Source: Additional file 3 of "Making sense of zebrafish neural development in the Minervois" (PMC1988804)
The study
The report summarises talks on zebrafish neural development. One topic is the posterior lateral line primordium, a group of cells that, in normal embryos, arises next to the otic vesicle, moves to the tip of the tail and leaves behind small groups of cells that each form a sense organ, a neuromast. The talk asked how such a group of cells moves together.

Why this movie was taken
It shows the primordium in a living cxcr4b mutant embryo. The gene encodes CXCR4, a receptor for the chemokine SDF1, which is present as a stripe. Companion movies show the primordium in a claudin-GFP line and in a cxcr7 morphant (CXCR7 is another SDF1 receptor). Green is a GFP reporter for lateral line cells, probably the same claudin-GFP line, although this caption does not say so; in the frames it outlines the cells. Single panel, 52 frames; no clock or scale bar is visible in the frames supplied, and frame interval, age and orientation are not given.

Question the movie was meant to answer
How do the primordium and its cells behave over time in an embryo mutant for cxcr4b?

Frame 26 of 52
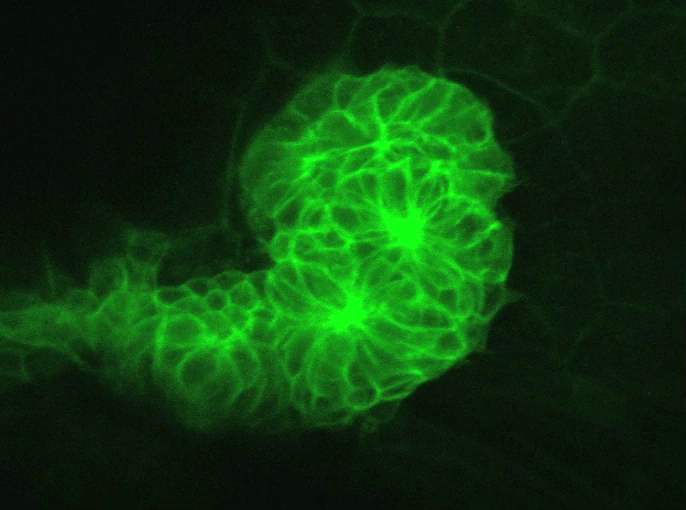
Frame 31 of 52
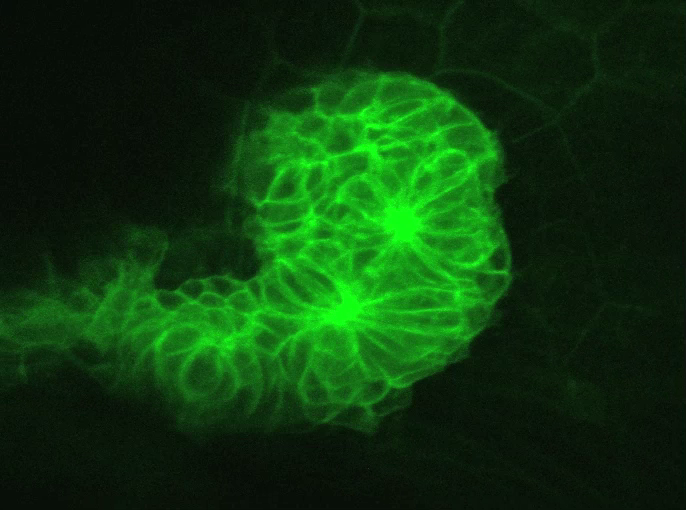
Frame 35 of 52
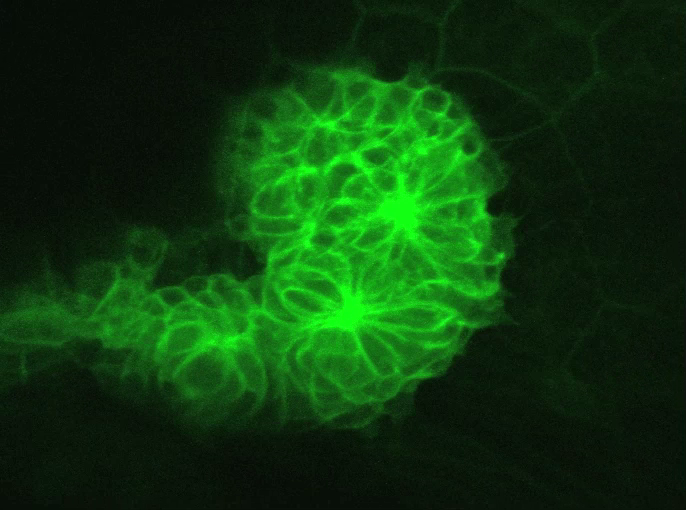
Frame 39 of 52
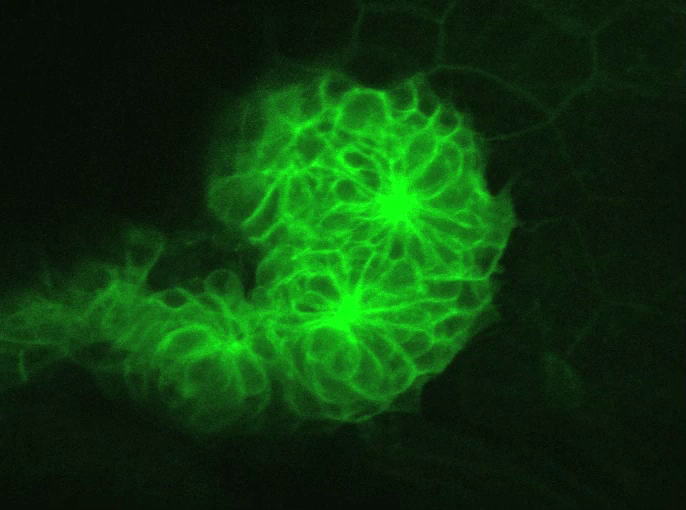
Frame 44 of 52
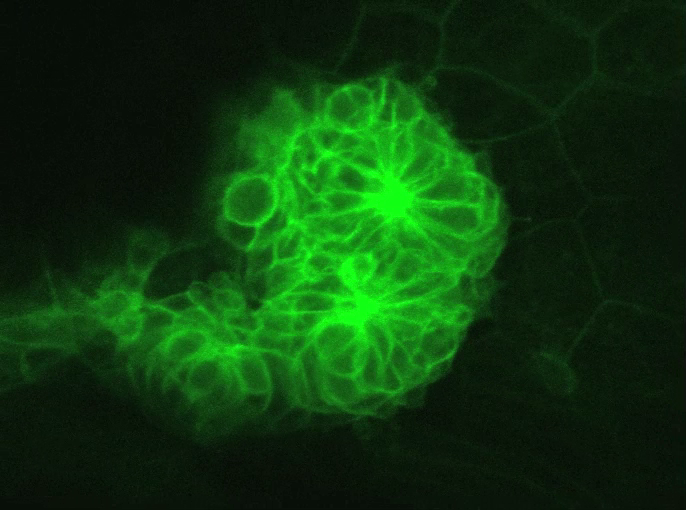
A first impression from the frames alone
Circulation starts at the rim with internal shear, then locks into near rigid-body turning. Frames: no steady turning is apparent before about frame 22. Edge cells then slide while inner cells lag (frames 26-31), and from about frame 32 inner and outer cells turn together while the outline stays put. Over the same interval both main rosettes become more regular. Inference: a fluid-like group that slides internally may become mechanically coupled, perhaps as radial packing improves, so that scattered edge pulling adds up to one rotation. Established: confined cohesive groups without a fixed front can rotate spontaneously in other systems. The background does not mention a delayed onset or a shear-to-rigid transition.

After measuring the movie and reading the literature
Stranded fish cell cluster turns in place
In one zebrafish embryo whose mutant lateral-line cell group cannot migrate, the stranded group first moved unsteadily and then turned anticlockwise in place for the last 20 frame steps, with its edge ahead of its interior for about six frames before both moved at the same rate.

What could not be tested comes first. There is one cxcr4b mutant movie, in two dimensions, without a clock; no second mutant, cell tracks in depth or perturbation was available. The cause of the motion is therefore inferred.

The lateral line primordium normally crawls along a chemokine stripe. Here it has curled into a rounded lobe that stays in place. The first reader proposed that circulation starts at the rim near frame 22, with the inside lagging, and then locks into rigid turning.

The late rotation is real. In 20 of 20 frame steps from frame 32, core and rim both turn anticlockwise, by optical flow that recovered synthetic rotations. Skin drift is small, the outline changes little, and the rosette axis turns too. Neither of two other primordium movies, claudin-GFP and cxcr7 morphant, shows mean rotation, although their elongated shape makes them imperfect controls.

Part of the reader's radial pattern also stands. In frames 26 to 31 the rim turns at 1.11 and the core at 0.27 degrees per frame, with separate intervals. Core and rim differ in four of five windows before frame 32 and in none of three after. Focus is near its lowest during the rim-ahead interval, so a focal contribution cannot be excluded.

The onset story does not stand as written. At 21 to 25 core and rim are equal. Before that the lobe is not still: frames 1 to 3 turn anticlockwise, and later windows drift weakly clockwise, with right-side cells reversing near frames 20 to 22. This early phase is poorly coherent, its whole-lobe rate is about the size of control scatter, and I hold a genuine reversal as only slightly more likely than not.

Locking by better packing is not shown. Motion left after removing rigid rotation dips from its peak at 26 to 31, but only to levels already present before frame 22, and chained tracks spread no less. Rosette order is higher at 32 to 38 in both rosettes, which fits the reader, but it rises with the turning, and the upper one falls late while turning continues.

The likeliest account is tumbling of motile, cohesive cells that lack a guided front. The source passages say only that the mutant primordium fails to migrate, and Figure 4 shows gene expression. The nearest paper opened, a review, credits Haas and Gilmour 2006 with tumbling in chimeric cxcr4b-mutant primordia; I could not open the original. Edge-to-core recruitment is described in cultured epithelia, and rotation with neighbour exchange in fly border cells. What remains is a measured time course in one embryo.

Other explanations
1. First reader's mechanical locking through better rosette packing. Tests needed: 3D strain, adhesion or constriction perturbation, more embryos; none could be run. For: core-rim difference in 4 of 5 windows before fr 32 and 0 of 3 after; residual and shear fall after 26-31; both rosettes' order is higher at 32-38. Against: residual after fr 32 is no lower than in 15-20 (1.42) or 21-25 (1.58); chained-track non-rigid spread is no lower (4.37 px per root-frame at 32-42 against 3.60-3.98 in 1-8, 8-21 and 21-32; 3.32 at 42-52); upper rosette order falls late while turning continues; fr 1-3 shows equal core and rim rates at low order (3 steps only). Probability 0.15.
2. Edge-driven recruitment of the core without stiffening. For: one episode (26-31). Against: equal at 21-25; core changed sign before rim near fr 4-8. Probability 0.3 for that episode, 0.1 as a rule; compatible with the main explanation.
3. Drift, tilt or focus. For: focus index is near its lowest at 26-31 (11.51), so a slow-looking core could partly be a focal change; top-left edge blurs late. Against: skin drift about 2 px in the upper-right region and about 1 px in the tail region; the lower-right region, with little signal, read 4.6 px; rosette axis turns with the tissue. 0.03 for the late rotation, 0.2 for the 26-31 core lag.
4. Bending or tip extension. For: outline centroid moves up about 20 px by fr 26. Probability 0.05 after fr 32, 0.3 for motion before fr 20.

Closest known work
Nearest, PMC6107837 (opened, passages): review reporting that Haas and Gilmour 2006 saw tumbling in cxcr4b-mutant primordia carrying transplanted wild-type cells, and similar tumbling in lef1 chimeras; reason 'not clear'. Same: tumbling of a stalled primordium lacking cxcr4b in most cells. Differs: chimeras; no angular speed, reversal or core-rim timing in the passages. Left as new: only the measured time course in one non-chimeric mutant, as far as the papers I could open show. Haas and Gilmour 2006 and Valentin 2007 were not opened and may already show it.
PMC9943890 (opened, passages): rotating T84 colonies like a disc, outer cells suggested to drag inner ones; cites MDCK rotation thought to begin at the border and direction switches with division. Differs: cell culture.
PMC5382290 (opened, passages): fly border cells, running and rotating modes, neighbour exchange during rotation. Differs: tissue, guided cluster.
PMC12424739 (search opening only): fly egg-chamber rotation initiation.
PMC7688310, PMC1847803, PMC5393887, PMC8631670, PMC11459259 (opened by keyword): no rotation of cxcr4b mutants found; U-turns in the second and fifth.

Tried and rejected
TV-L1 flow returned nothing, apparently timing out; replaced by ILK flow. Radial bins about a chosen centre rejected as a shear test because the answer depends on centre: at 26-31 inner/outer was -0.36 about the centroid but 1.42 about (285,380); centre-free core and rim fits used instead. R2 alone rejected as evidence of rigidity because it rises with speed at constant residual. Chained flow tracks: -3.1 (1-8), +3.5 (8-21), -8.8 (21-32), -16.4 (32-42), -13.7 deg (42-52). Window choice matters: fr 1-7 averages anticlockwise 1-3 with mixed motion at 4-7 (core +0.90, rim -0.38, R2 0.29 and 0.13). Windows were chosen after viewing the movie, and the bootstrap is spatial only, so it does not include between-embryo or temporal sampling error.

